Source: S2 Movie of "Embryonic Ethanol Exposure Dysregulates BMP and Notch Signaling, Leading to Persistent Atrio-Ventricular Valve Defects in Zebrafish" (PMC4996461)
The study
The authors expose zebrafish embryos to ethanol from 3 to 24 hours post fertilization, return them to normal medium, and examine the heart at later stages, in particular the valve region between atrium and ventricle (the atrio-ventricular canal) and the signalling active there.

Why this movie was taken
It is one of three live recordings of beating hearts at 3 days post fertilization (one control, two ethanol doses). This embryo received 100 mM ethanol (E100). It carries Tg(fli1:EGFP), which labels endothelium and endocardium (the heart's inner lining); myocardium is not labelled. Single greyscale panel; bright is EGFP. The living embryo was embedded in agarose and imaged by light-sheet microscopy (SPIM) at 100 frames per second, with playback stated as 16 frames per second. The file contains many repeated frames, so frame number may not give real time. The ventricle faces upward. No clock or scale bar is given.

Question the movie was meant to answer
In a living, beating heart after early ethanol exposure, what do the labelled lining of the chambers and the atrio-ventricular canal look like, and how do they move through the cardiac cycle?

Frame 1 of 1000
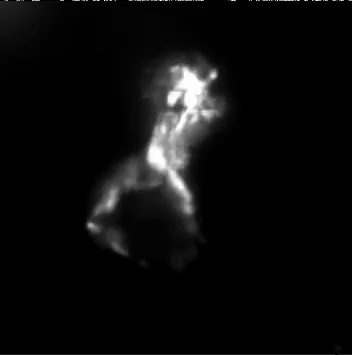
This is the endocardium of a 3-day zebrafish heart, the endothelial sheet that lines both chambers and, at the atrio-ventricular canal, builds the valve. fli1:EGFP marks this sheet, so the unlabelled myocardium that drives the beat can only be inferred from how the lining moves. Blood normally enters the atrium, which contracts and pushes it through the canal into the ventricle; the ventricle then ejects it into the outflow tract. In normal embryos, canal endocardial cells have already formed a layered cushion by about 65 hours, and a leaflet can be seen on the superior side from about 72 hours [PMC8794269], shaped by flow-dependent signalling. The movie asks how this lining looks and moves after ethanol exposure that ended at 24 hours, before the valve formed.

At this moment the atrium is wide but probably still refilling: its thin lining bows around a dark lumen, while its roof remains uneven and partly bridged below the canal. The atrial lining converges on a narrow neck, where a thick, bright cluster on one side lies against a paler, streaked pouch, probably the two sides of the canal. Beyond it, the ventricular endocardium is folded into a compact, bright mass with little open lumen, consistent with ventricular contraction. The boundary between canal, ventricle and outflow tract is uncertain in this one optical section, and a single frame cannot separate contraction from an abnormally small or collapsed ventricle.

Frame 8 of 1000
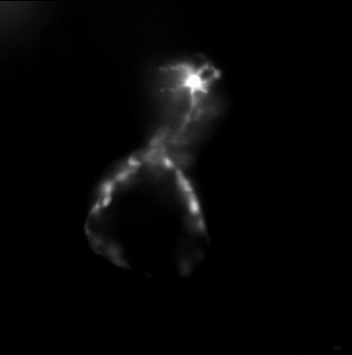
The ventricle finishes its squeeze while the atrium completes its filling, the pairing expected late in ventricular systole. The atrial roof clears and rises toward the canal while the side walls move outward only slightly, turning an irregular outline into a rounder, tauter one. In the ventricle, the remaining bright patches draw in and disappear from the section, leaving a small dense core with thin strands radiating from it, probably endocardium pressed together as the unlabelled myocardium squeezes the lumen nearly shut. The core lies toward the chamber's far end, away from the canal. This favours contraction over a permanently collapsed chamber, but only re-expansion would settle it.

At the canal, the thick one-sided cluster gives way to two compact endocardial clusters flanking the atrial entrance, with fainter tissue between them. The canal lining has probably been pulled or rotated through the optical section, so its dimming need not mean fewer cells or less fli1:EGFP. Whether the faint tissue seals the canal cannot be judged, because blood is unlabelled.

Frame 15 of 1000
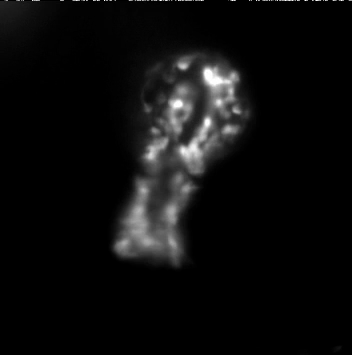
The atrium is now contracting as the ventricle fills, so the heart has passed from ventricular systole into atrial systole. The atrial lining first draws in at its floor while the ventricular core is still compact; the side walls then close to a narrow corridor as the ventricular endocardium spreads into a broad, rounded chamber. This re-expansion rules out a permanently collapsed ventricle. The ventricle's outline barely widens until the atrium begins to draw in, then regains almost its full size within about six frames. This fits atrial contraction driving most of the filling visible here, with relaxation of the unlabelled ventricular myocardium probably contributing.

At the canal, the endocardium separates into two thick, unequal banks around a dark passage that continues as a slit into the ventricle, presumably the blood path. The lining's return to brightness supports the earlier idea that it had moved out of the section. Endocardial patches outside the slit, with dark gaps between them, may wrap early trabeculae, though an obliquely cut wall could look similar. Neither valve competence nor an ethanol effect can be judged from this alone.

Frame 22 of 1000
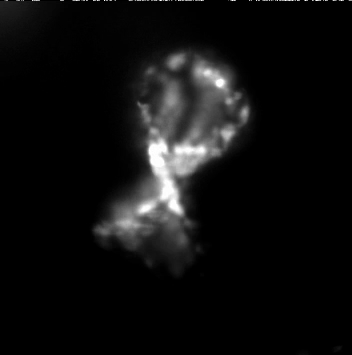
The heart is passing from the end of atrial systole into closure of the canal, with the ventricle filled and not yet visibly contracting. The two atrial walls first come together, erasing the corridor between them; one canal bank and the collapsed atrial roof below it then line up as a dense, solid-looking stalk, so only its ventricular part is probably canal. This order fits contraction passing from the atrium into the canal, whose myocardium conducts slowly in other zebrafish work [PMC8558220], although pressure from the full ventricle could also push the banks together. The ventricular lining stays rounded, with patches spread around its rim and a blurred slit between its inner folds.

At the atrial end, the stalk now splits into two short arms over a dim space, probably the atrial roof starting to reopen. The canal banks remain unequal: one continues into the stalk, while the other forms a broad wedge with a flat ventricular edge. They nearly meet, but thick tissue in one section shows neither a complete seal nor true leaflets. The stalk's extra brightness probably reflects crowded endocardium entering the section, not new EGFP.

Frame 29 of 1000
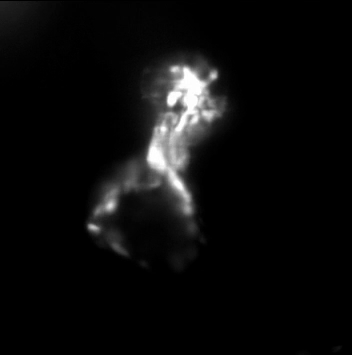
The ventricle is now in systole while the atrium refills, beginning the next beat. The atrial roof opens first, its two arms parting while the ventricle is still round; the ventricular lining then crowds inward, its central slit narrowing until bright cords and patches merge into a dense core. The unlabelled myocardium is probably squeezing the lumen, folding the endocardium. Dark gaps among the patches persist partway through the squeeze, fitting endocardium around early trabeculae, though wrinkling could look similar.

The atrial-side part of the stalk unzips toward the ventricle and becomes a long strand of atrial wall around a clearing lumen. The canal banks stay at about the same level as this happens, so the atrial entrance moves mainly because collapsed walls separate. One canal bank stays a compact, bright cluster; the other loses its flat ventricular edge and becomes a paler, lengthwise-streaked pouch, probably stretched or tilted by the contracting ventricle. The atrium could be filling from the veins, by backflow through the canal, or both; without labelled blood, this cannot be settled.

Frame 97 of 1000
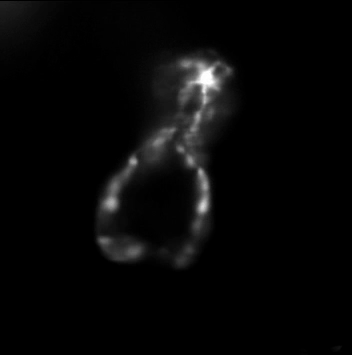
The heart repeats essentially the same beat, with atrial emptying, ventricular filling, canal closure and ventricular squeeze recurring in order, and it is now turning from ventricular emptying to the next atrial systole. This regular one-to-one coupling suggests that conduction through the canal works after ethanol, though one embryo cannot show it is normal. Atrial emptying with ventricular filling takes only a few frames; ventricular squeezing and atrial refilling take longer, though repeated frames make exact durations unreliable.

The atrial floor is already drawing inward while the ventricular core stays compact, so contraction probably starts near the inflow end. At the canal, the linings begin to part and dark gaps appear between the ventricular cords, probably early relaxation. The thick cluster and opposing pouch become a paler plate and a beaded strand, then thick banks return each beat. This reversibility supports deformation and movement through the section rather than tissue loss. No slender, freely swinging leaflet is evident, but neither sealing nor an ethanol-specific defect can be established here.

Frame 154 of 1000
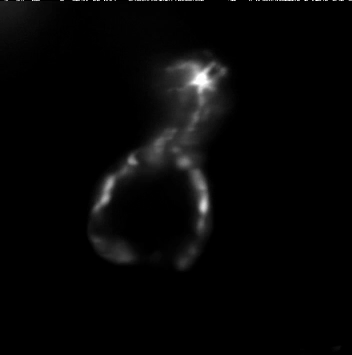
The heart keeps the same beat, and its lining shows no lasting change. The ventricle is again near the end of its squeeze, its endocardium drawn into a compact core, while the rounded atrium is close to full. The canal repeats its sequence too: thick banks open around a passage, close, then fade to a pale plate and beaded strand, so these forms reflect phase and section rather than remodelling.

This cycle narrows the refilling question. The atrial walls begin to separate while the ventricle is still broad, so initial refilling probably reflects atrial relaxation and venous inflow rather than blood driven back by ventricular contraction. Most expansion follows during the squeeze, when backflow remains possible. Tissue bridges the canal through much of that squeeze, and a dark gap reappears only near its end. That fits bulky banks pressed together by the canal's unlabelled myocardium, but one section cannot show a seal, and an ethanol effect needs the control.

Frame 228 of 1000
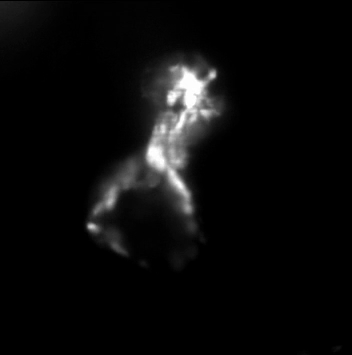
The heart keeps the same one-to-one beat, and its lining shows no lasting change: one cycle apart, the canal banks, ventricular cords and atrial walls return to almost the same shapes. Such repeatability points to steady pacing and conduction. The heart is now midway through ventricular systole, with the ventricular endocardium crowding inward while the atrium is still refilling.

The two canal banks lie against each other, a compact bright cluster beside a streaked pouch, with no clear passage between them. They already touch as the atrial roof opens and stay together into the squeeze, which supports closure by apposed bulky tissue; a seal remains unproven. A faint fold hangs from the cluster into the atrium at this phase and fades later in the squeeze. It could be canal lining pushed back by ventricular pressure, or simply atrial roof cut obliquely. As the squeeze proceeds, the atrial entrance advances toward the ventricle, but the banks above it stay at nearly the same level and the ventricular lining gathers away from them. The advance is therefore mainly collapsed atrial roof peeling apart as the chamber refills; a pull on the canal by the shortening ventricle is not evident in this section.

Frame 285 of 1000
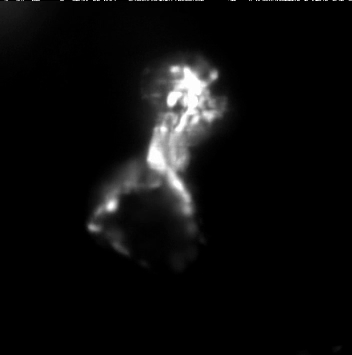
The heart keeps its one-to-one beat with no lasting change in the lining. The ventricle is again in mid-systole while the atrium refills. Its endocardial patches are slightly less merged than before, but this fits a marginally earlier point in the squeeze, since the same patches fuse into a compact core and spread apart again every beat.

This cycle helps explain the faint fold below the canal's bright cluster. As the atrium reopens, its roof separates from the collapsed stalk as two arms. One arm is a beaded strand that reaches the cluster; as that side lifts, the fold remains along its lower edge, joined to the atrial wall, then fades as the roof rounds out. Obliquely cut atrial roof is therefore now likelier than canal lining pushed back by ventricular pressure, though one section cannot exclude the latter. The canal banks themselves still meet as bulky tissue without a visible free leaflet; whether ethanol contributed to that form needs the control.

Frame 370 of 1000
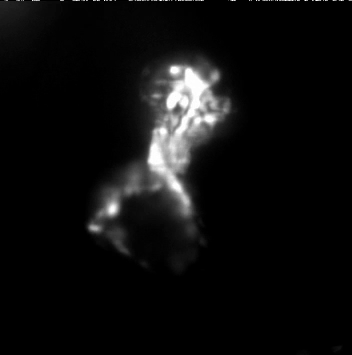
The heart keeps its one-to-one beat, and about three beats later its lining is essentially unchanged. The ventricle is again in mid-systole, with its endocardial patches crowding inward, while the atrium refills below two apposed canal banks. The slightly less merged patches fit a marginally earlier point in the squeeze.

The ventricular lining offers a further clue to how this chamber empties. Its central slit narrows beside a bright cord; as the patches collapse, a thin strand remains between the canal and the compact core. That strand becomes beaded late in the squeeze, and a slit reopens along roughly the same line when the atrium contracts. The strand is therefore probably endocardium folded around the nearly closed blood path, although tissue moving through the section could mimic this continuity.

The canal banks again meet while the ventricle is still rounded, so closure begins before the obvious squeeze. Sealing and any ethanol effect remain unresolved.

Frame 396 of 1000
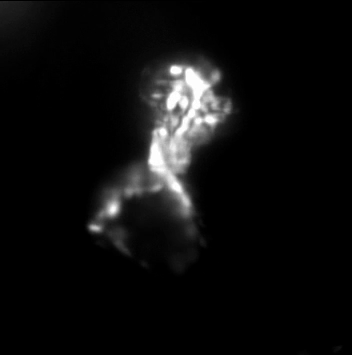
The heart runs through almost one more full beat and returns to mid-systole with its lining almost unchanged, from individual ventricular patches to the fold under the canal's bright cluster. That match points to steady pacing and conduction, with no detectable remodelling of the labelled tissue.

This cycle shows how the atrial entrance is reset. As the atrium empties, its walls close against each other below the canal into a stalk; as it refills, they peel apart from the inflow side toward the ventricle. The entrance travels about a fifth of the heart's length in this way, whereas the bulk of the closed canal banks shifts by only about a twentieth, and slightly toward the atrium during the squeeze. The one clear step toward the ventricle comes as the canal opens at the start of atrial contraction, when tissue also moves through the section. There is thus little sign that the ventricle pulls the canal to itself to fill the atrium.

Near peak atrial emptying, the gap between the thick canal banks lines up with both the atrial corridor and the ventricular slit, consistent with one inflow path. The banks then meet while the ventricle is still round, one drawn long and narrow against the other's broad wedge. This again suggests closure by bulky, unequal tissue; sealing and any ethanol effect remain unresolved.

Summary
The endocardium moves passively: unlabelled myocardium contracts and this labelled lining folds, spreads or closes around the blood path. At frame 1 the ventricle is squeezing while the atrium refills; by frame 8 the ventricular lining is a compact core. Around frame 15 the atrium empties through a slit between two canal banks and the ventricle expands. By frame 22 the atrial walls have collapsed against each other, begun to part again at the inflow side, and the canal banks have nearly met. The atrium then reopens, beginning while the ventricle is still broad, and by frame 29 the ventricle squeezes again.

The beat repeats about 14 times over frames 1–396 and about 35 times over the whole file, each lasting 28.4 frames with beat-to-beat variation under half a frame, and with no lasting change in the lining. Frame 285 returns nearly to the state at frame 1; frame 396 is a slightly earlier point in the same squeeze. This fits steady pacing and one-to-one conduction. No two sampled frames are identical, so a looped clip does not explain the regularity, but uncertain frame timing prevents a heart rate.

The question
The movie answers partly. It shows clearly that both chambers' lining deforms reversibly and alternately after 100 mM ethanol. Atrial walls are smooth and expanded in frame 97, then collapsed around frame 15; the ventricular lining forms a core in frame 97 and a rounded, patchy chamber in frame 22.

Canal endocardium forms thick, unequal banks that open around frame 15, meet in frames 285 and 396, and look like a pale plate and beaded strand in frame 97. I see no slender, freely swinging leaflet. The control movie also closes its canal with a thick, bright mass and shows no such leaflet at this resolution, so the bulky form alone cannot be called an ethanol effect. The beat occupies nearly the same number of frames in the control, this embryo and the 150 mM embryo (28.7, 28.4 and 29.0), so no slowing is evident if all were handled alike.

The clearer contrast is layout: the control's chambers lie side by side in the view, while both exposed hearts have the ventricle stacked above the atrium. Similar stacking was reported in older ethanol-exposed larvae [PMC5750563]; here one heart per dose and differences in mounting or section make it only suggestive. One section without labelled blood cannot establish sealing or backflow.

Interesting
1. The atrium collapses within about six frames but takes about twenty to refill, with clearing spreading from its floor toward the canal. Contraction may sweep from the inflow end, followed by slower relaxation and filling. The asymmetry is clear, its cause only moderately so. Calcium or voltage imaging with tracked blood cells, in control and exposed hearts, would test this.

2. The atrial entrance advances toward the ventricle during the squeeze by about a fifth of the heart's length, yet the canal banks barely move and the ventricular lining gathers away from them. The advance is mainly the collapsed atrial roof peeling open, rather than the ventricle pulling the canal. Confidence is moderate, because the banks change form as they pass through the section. Phase-matched 3D tracking of single canal cells would test it.

3. Ventricular lining spreads as rim patches around dark gaps (frame 22) and crowds together in systole (frame 396). The gaps may hold early trabeculae, but wrinkled or obliquely cut lining is possible; confidence is low. A myocardial reporter imaged alongside fli1:EGFP, in the beating and briefly arrested heart, would show whether muscle fills them.

